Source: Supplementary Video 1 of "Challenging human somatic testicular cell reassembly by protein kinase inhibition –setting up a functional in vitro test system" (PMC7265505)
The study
The authors enzymatically dissociate testis tissue from adult patients undergoing gender-confirming surgery (after hormone therapy), culture the mixed primary cells, and test how a broad-spectrum protein kinase inhibitor, K252a, affects their behaviour.

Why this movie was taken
It is the no-treatment control, with neither K252a nor its solvent DMSO, for comparison with vehicle and drug-treated cultures. About 500,000 cells were seeded per well of a 24-well plate and kept at 35 °C and 5% CO2. Imaging is phase contrast, 10x magnification, single panel, greyscale; no fluorescent marker or stain, so cell types are not labelled. The paper calls multicellular clumps "aggregates". Recording began on day two after seeding, one frame every 10 min, played at 5 frames per second (1 s of video = 50 min). The legend says about 16 h, but 145 frames at 10 min would be about 24 h, so total duration is uncertain. No clock or scale bar is visible in the frames supplied.

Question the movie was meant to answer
How do untreated testicular cells, singly and in groups, move and change their arrangement over the recording?

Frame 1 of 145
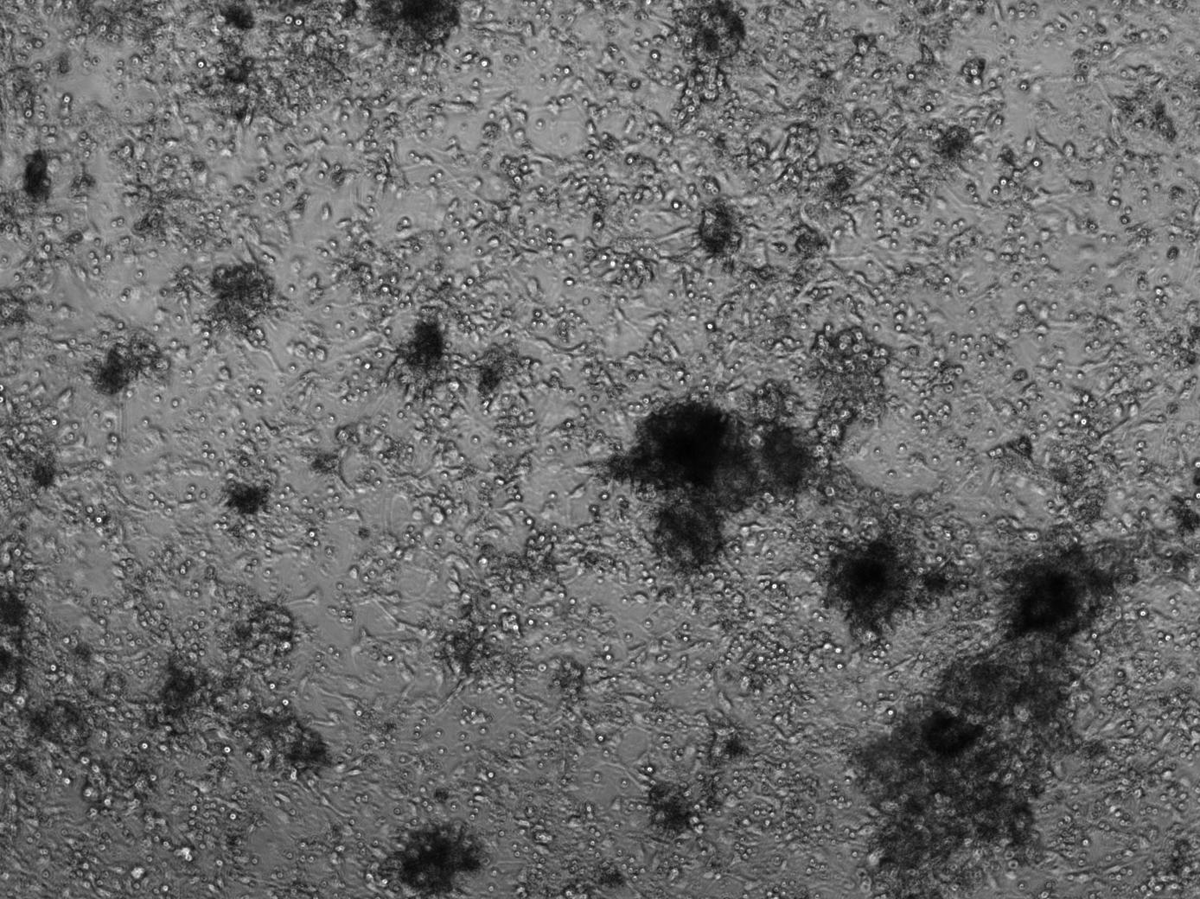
The wells hold a mixed population from adult testis: probably peritubular myoid cells, Sertoli cells, Leydig cells, macrophages and vessel cells, with few germ cells, because hormone therapy usually suppresses spermatogenesis. In the testis, Sertoli cells adhere to one another and to germ cells inside a tubule, while myoid cells wrap it and contract. Enzymes have destroyed that architecture, so any new order must come from the cells' own adhesion, crawling and actomyosin pulling. Those processes depend on kinase signalling, which K252a broadly blocks; this untreated well shows what the cells do when it is left intact.

By day two the cells have already sorted into different states. Elongated, flattened cells have attached and spread into a patchy layer, and many small, round, bright-edged cells lie among them, either loosely attached, germ or blood cells, or dying; phase contrast cannot separate these. Other cells have piled into aggregates too thick to transmit much light. Several small ones are compact with spiky, radiating edges, suggesting that cells at their rims grip or pull on neighbours. The larger masses are lobed and irregular, with dense cores and looser margins, as if several clumps were joined, though incompletely dissociated tissue could look the same. One still frame cannot show whether they are gathering or dispersing.

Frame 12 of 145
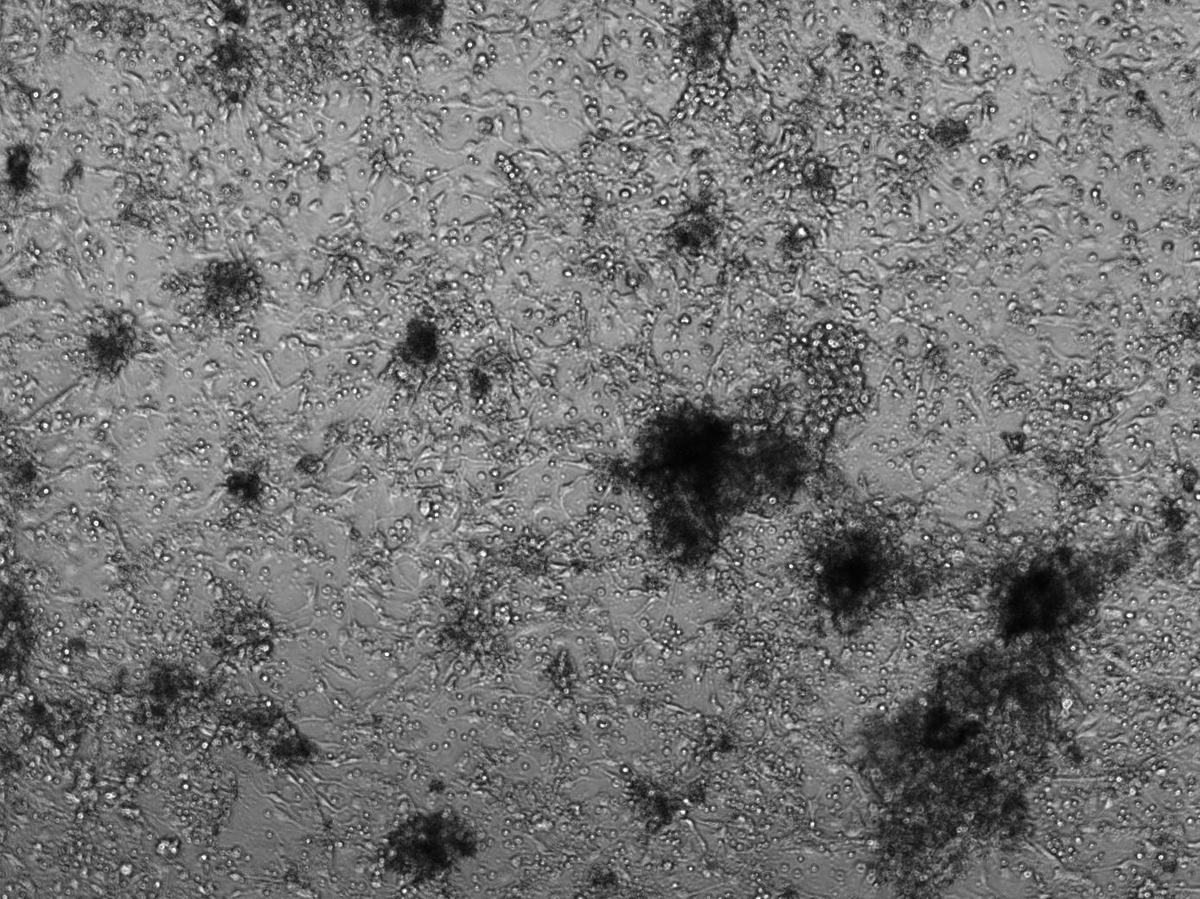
The aggregates are pulling themselves together: over roughly 110 minutes, gathering is beginning, mainly within clumps whose parts already touch. In the largest aggregate, the side and lower lobes have drawn closer to the dense core, and the notches between them are filling in gradually. A small two-part clump has rounded into one compact body, with a straight strand running from its rim across the neighbouring cells. The well image drifts slightly as a whole, so only these changes in relative position count as movement.

Cadherin-type adhesion probably holds the lobes together while actomyosin contraction, perhaps in myoid cells, shortens the bridges between them; the strand fits that pulling but does not prove it. The cluster of round cells stays tethered to the big aggregate without merging. Not every clump compacts: a small one above this cluster has become looser and more irregular. Between separate aggregates the change is small: the dense cores of the largest one and its middle neighbour are about 8% closer, part of which may be the lobes shifting inside the largest aggregate.

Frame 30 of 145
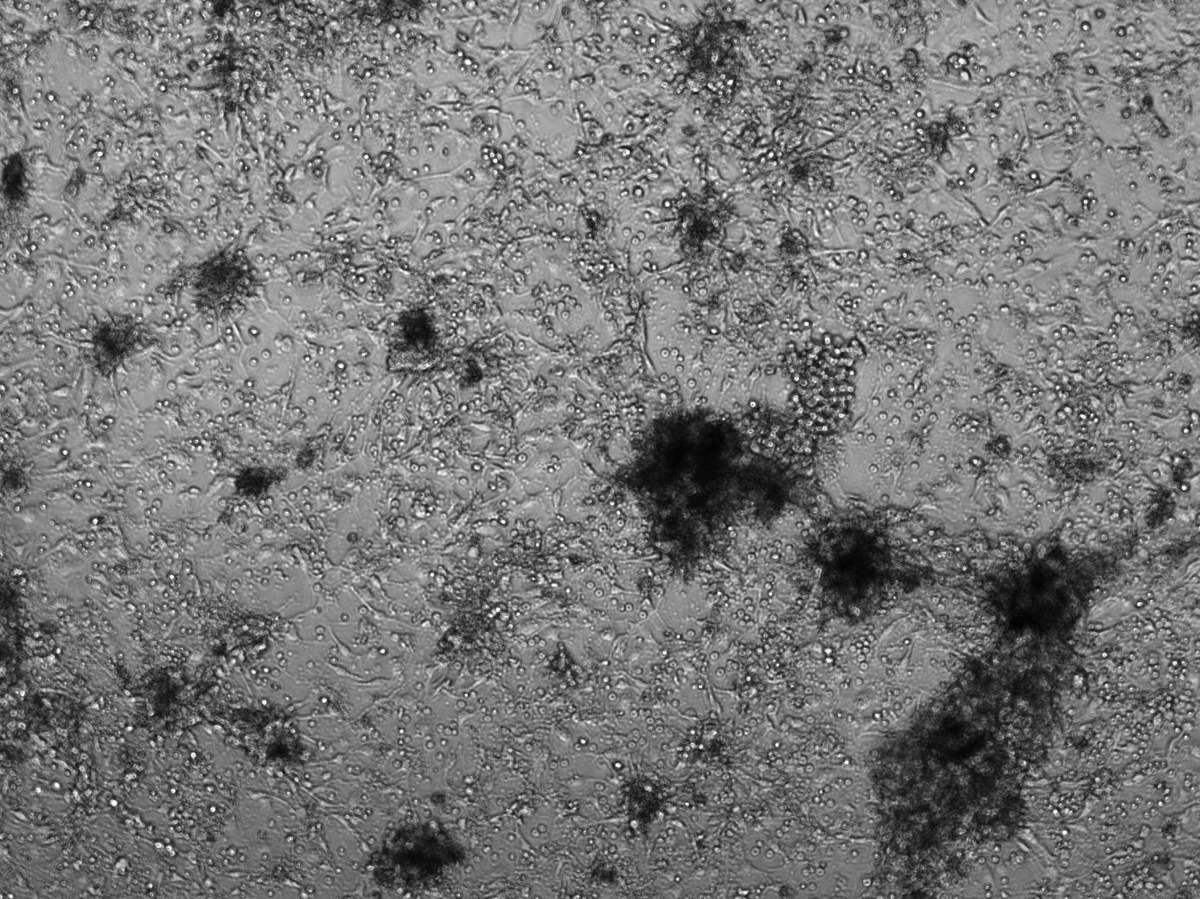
Contraction now seems to be working between aggregates as well as within them. Over these three hours the largest aggregate keeps drawing its side lobe into the core, and the loose mass of the lower chain pulls in its frayed margins to become a narrower band with straighter sides, still joined to the dense clump at its head. Cells between the large aggregates form more continuous bridges, whose smooth, inward-curving border faces sparsely covered substrate. That shape is typical of cell sheets under tension, so linked cells are probably pulling on each other through actomyosin and adhesions, though cells crawling along shared matrix could look similar.

Movement between aggregates is slow and selective. In the upper culture one aggregate has started toward a radiating clump, their spacing falling by roughly 5–10%, and two small neighbouring clumps have closed part of their gap. The cores of the largest and middle aggregates keep nearly the same spacing, perhaps because substrate anchorage resists the pull. The tethered round-cell cluster packs into a narrower, sharper-edged patch yet does not blend into the aggregate, suggesting that its cells adhere differently.

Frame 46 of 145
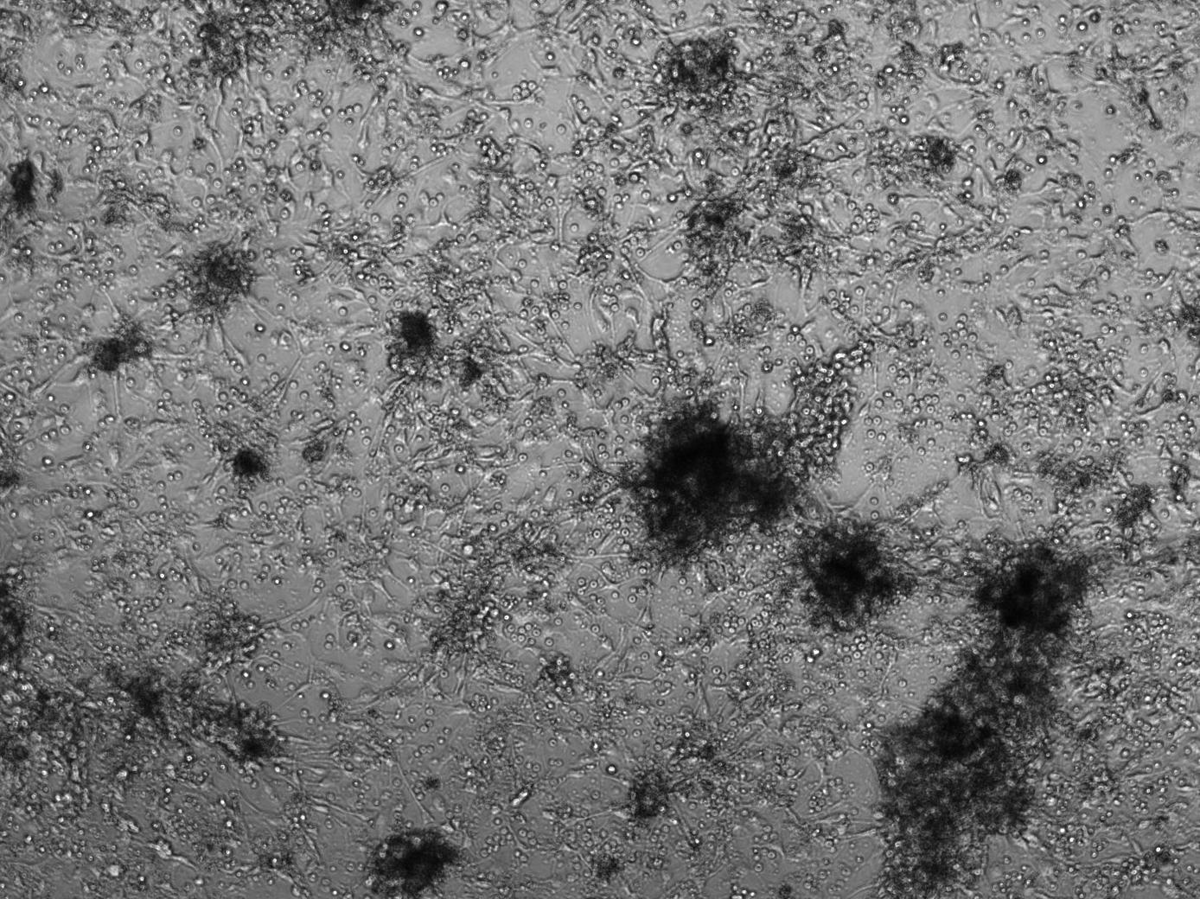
The aggregates are still tightening, and the first separate pair is now clearly coming together. In the upper culture, one aggregate and the radiating clump close about an eighth of their spacing over about 160 minutes, through a field of elongated cells. Elsewhere the pulling mostly reshapes aggregates: the largest rounds off as its lower and side lobes settle into one mass, and its middle neighbour loses its side extension. Several small clumps also condense, some with straight processes radiating from their rims. Cortical actomyosin and cadherin adhesion would produce this rounding, though neither is visible here.

The tethered round-cell cluster changes shape strongly: it gradually narrows, tilts and draws out into a tapered strip, its far tip continuous with elongated cells. It is probably being stretched between these cells and the aggregate, so it is mechanically coupled to its neighbours even though its cells remain distinct; active crawling within it is an alternative.

The largest and middle cores come only about 5% closer, so large bodies still respond less than the upper pair. The small clump above the round-cell cluster spreads and loosens, so cells are also being lost or redistributed locally.

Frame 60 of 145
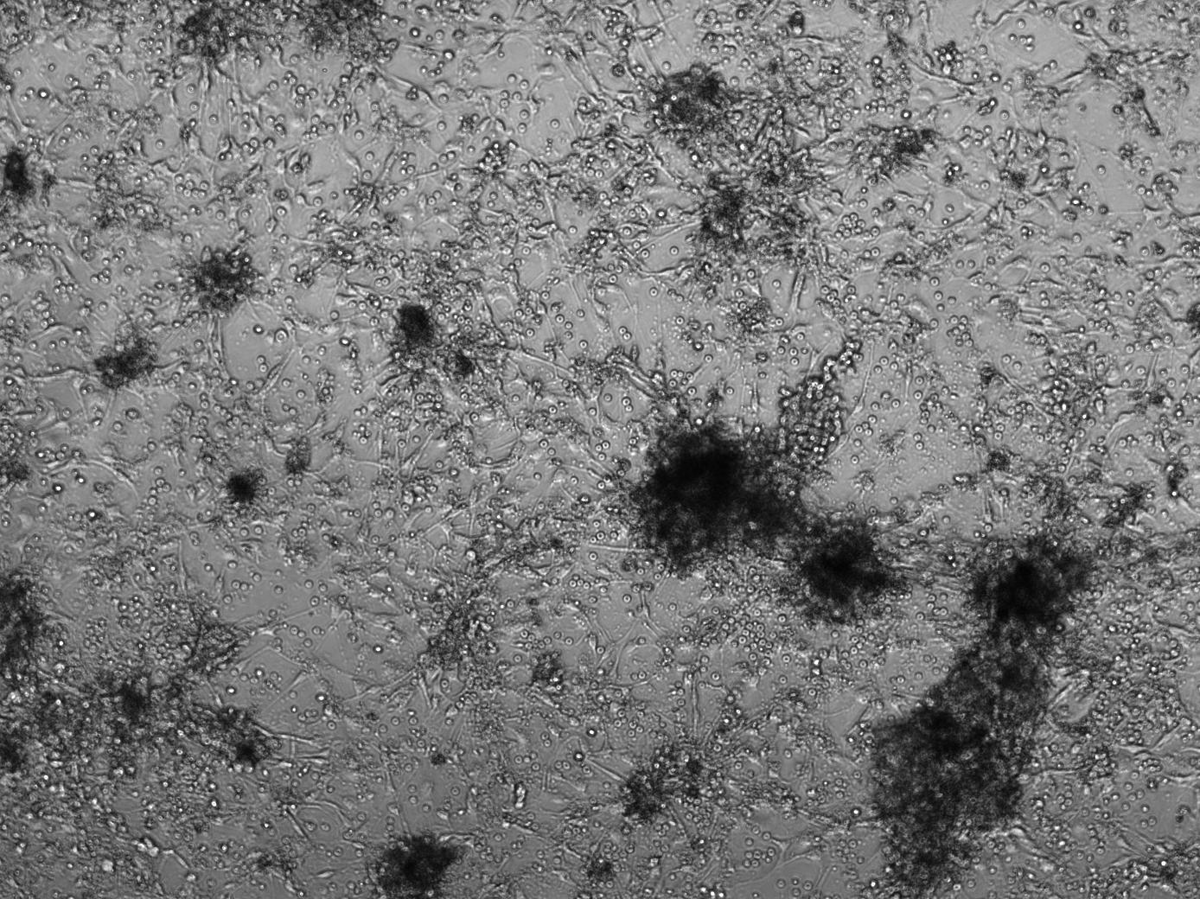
Tension is probably bringing more separate aggregates together, with neighbours behaving differently. Over about 140 minutes the largest aggregate edges toward its middle neighbour, and the thin gap between them fills with dense cells into a broad bridge; the middle one hardly shifts, and its spacing from the dense clump at the head of the lower chain barely changes. In the upper culture the aggregate keeps moving steadily toward the radiating clump, closing about a fifth of the remaining distance through a network of elongated cells. Some aggregates are therefore mobile while others are probably more firmly anchored.

Actomyosin pulling through linked cells would explain this, though cells crawling into the gap could build the bridge too. A small compact clump nearby is drawn out into a spiky, lopsided shape within the first hour and stays so, consistent with uneven pulling at its rim, or with cells migrating out.

The round-cell strip remains tethered and distinct, only slightly narrower, so its stretching has slowed.

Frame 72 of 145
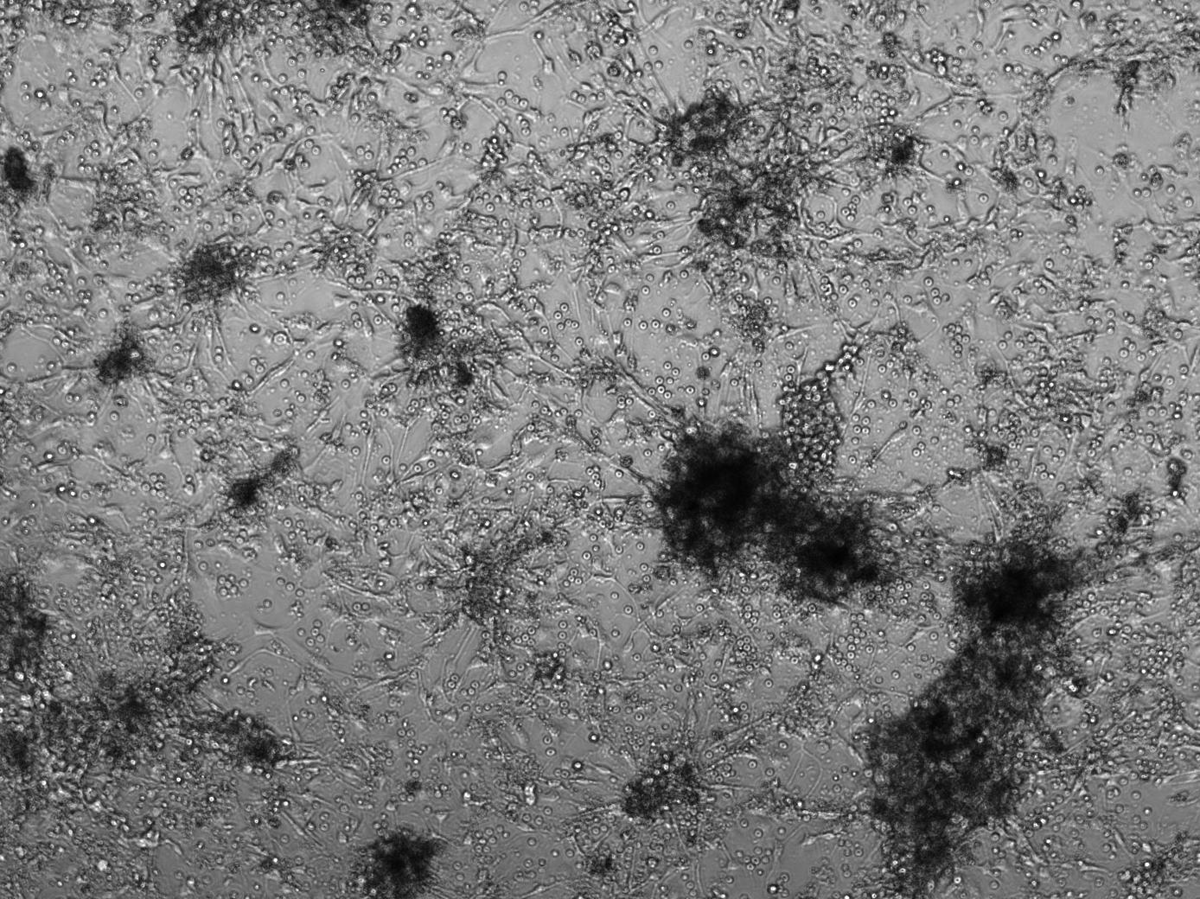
Aggregates are now fusing with their neighbours. Over about two hours the largest aggregate and its middle neighbour draw toward each other, their cores coming about a sixth closer, and the bridge between them thickens until they form one continuous, two-cored mass. Because both cores move, each is probably pulling on the other through adherent cells in the bridge. The gap from the middle aggregate to the chain hardly changes.

The upper aggregate keeps closing on the radiating clump, whose separate parts also draw together. A small compact clump and its satellite come nearer, then become joined by a dense strand only near the end of the interval. Near the upper right, loose elongated cells align into strands converging on a small new clump; these are bundles of crawling or contractile cells, not testis cords, which are Sertoli cells wrapped by myoid cells.

The lopsided clump beside the upper pair rounds up within about an hour and stays compact. That recovery could come from released or rebalanced tension or from active contraction; it argues against the outward migration I offered earlier.

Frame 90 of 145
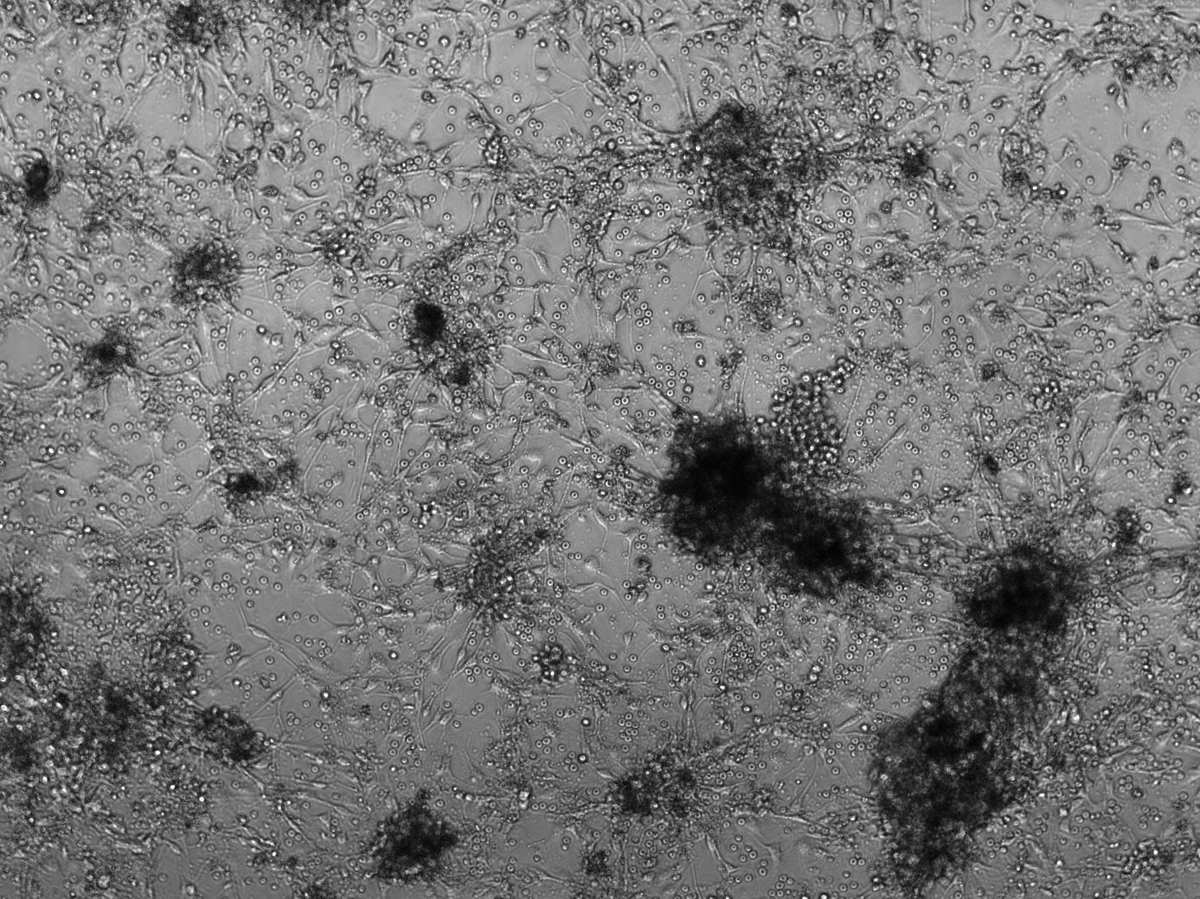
The upper aggregate and the radiating clump have now fused. Within about the first hour and a half their gap fills and the two bodies become one mass, which then tightens more slowly. That order fits contact first and compaction afterwards, probably through cadherin adhesion and actomyosin contraction. Elongated cells align into a taut-looking strand from the new mass to the small compact clump beside it, though the clump stays separate. As cells gather, barer substrate opens between this mass and the largest aggregate.

The two-cored mass brings its cores only about 7% closer in these three hours, so its fusion has slowed without stopping. The dense clump at the head of the lower chain rounds up but remains attached, and a diffuse group near the culture's center condenses into a small clump with radiating cells.

The round-cell strip shortens and broadens slightly, suggesting eased tension, yet still does not mix. The new clump at the upper right loosens into a network, so the convergence I noted there was not lasting.

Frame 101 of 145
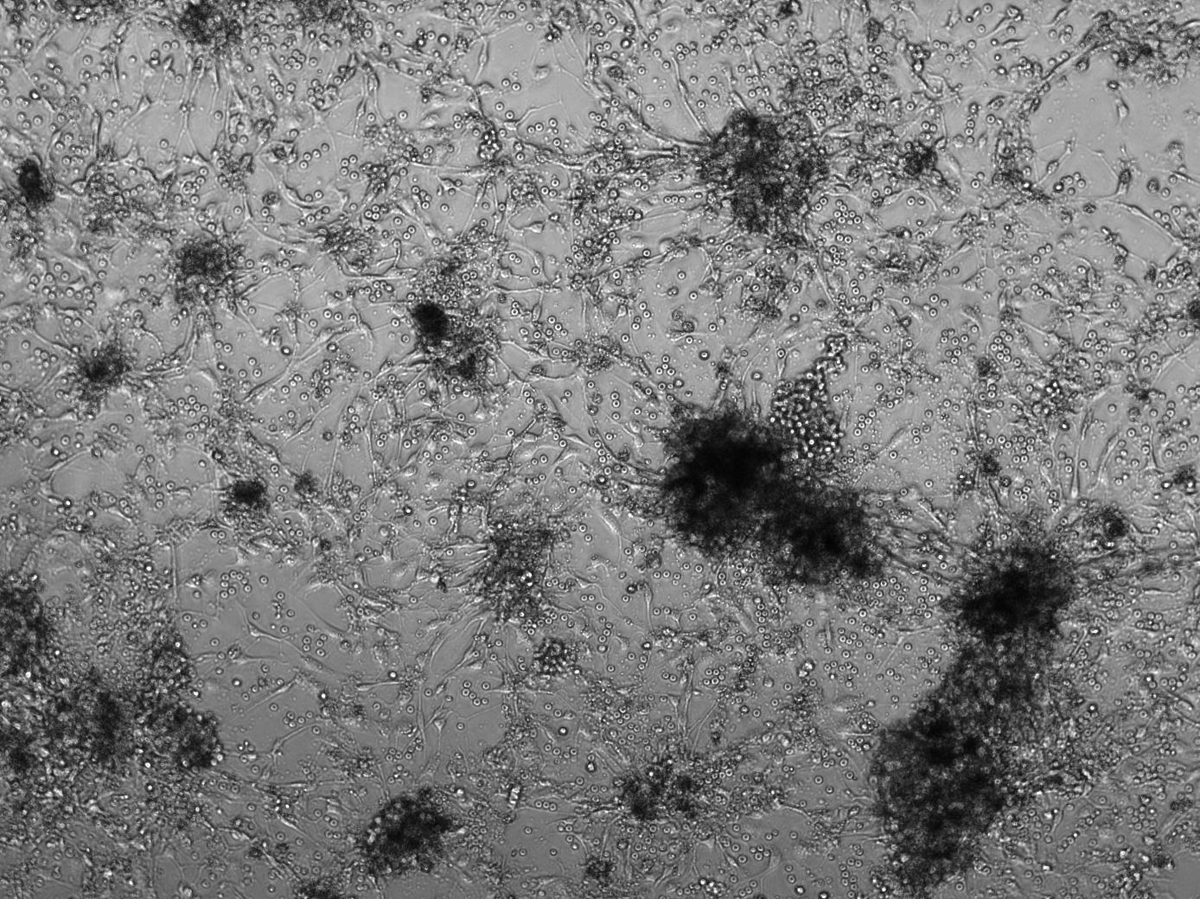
The aggregates keep tightening, but one of their links is lost. The upper fused mass draws in its ragged margins over nearly two hours, becoming rounder and denser while straight strands of elongated cells still hold its side. At the lower left, a side clump is pulled into the neighbouring group, mostly in the second half of the interval, and the diffuse central group packs into a narrower, denser clump. Sustained actomyosin contraction with cell–cell adhesion probably drives all three.

The small clump that had joined its satellite separates: the strand, already thinned when the interval starts, frays and is gone within about 20 minutes, the clump rounds up, and the two end roughly a quarter further apart. They step apart only slightly when the strand goes and then drift, without a large recoil at this frame interval. Strand cells that let go or retract would explain this at least as well as a bridge breaking under tension.

The round-cell strip narrows and tapers again, so the easing I suggested was temporary; it still does not mix. The two-cored mass and the lower chain keep their spacing, probably because anchorage balances the pull.

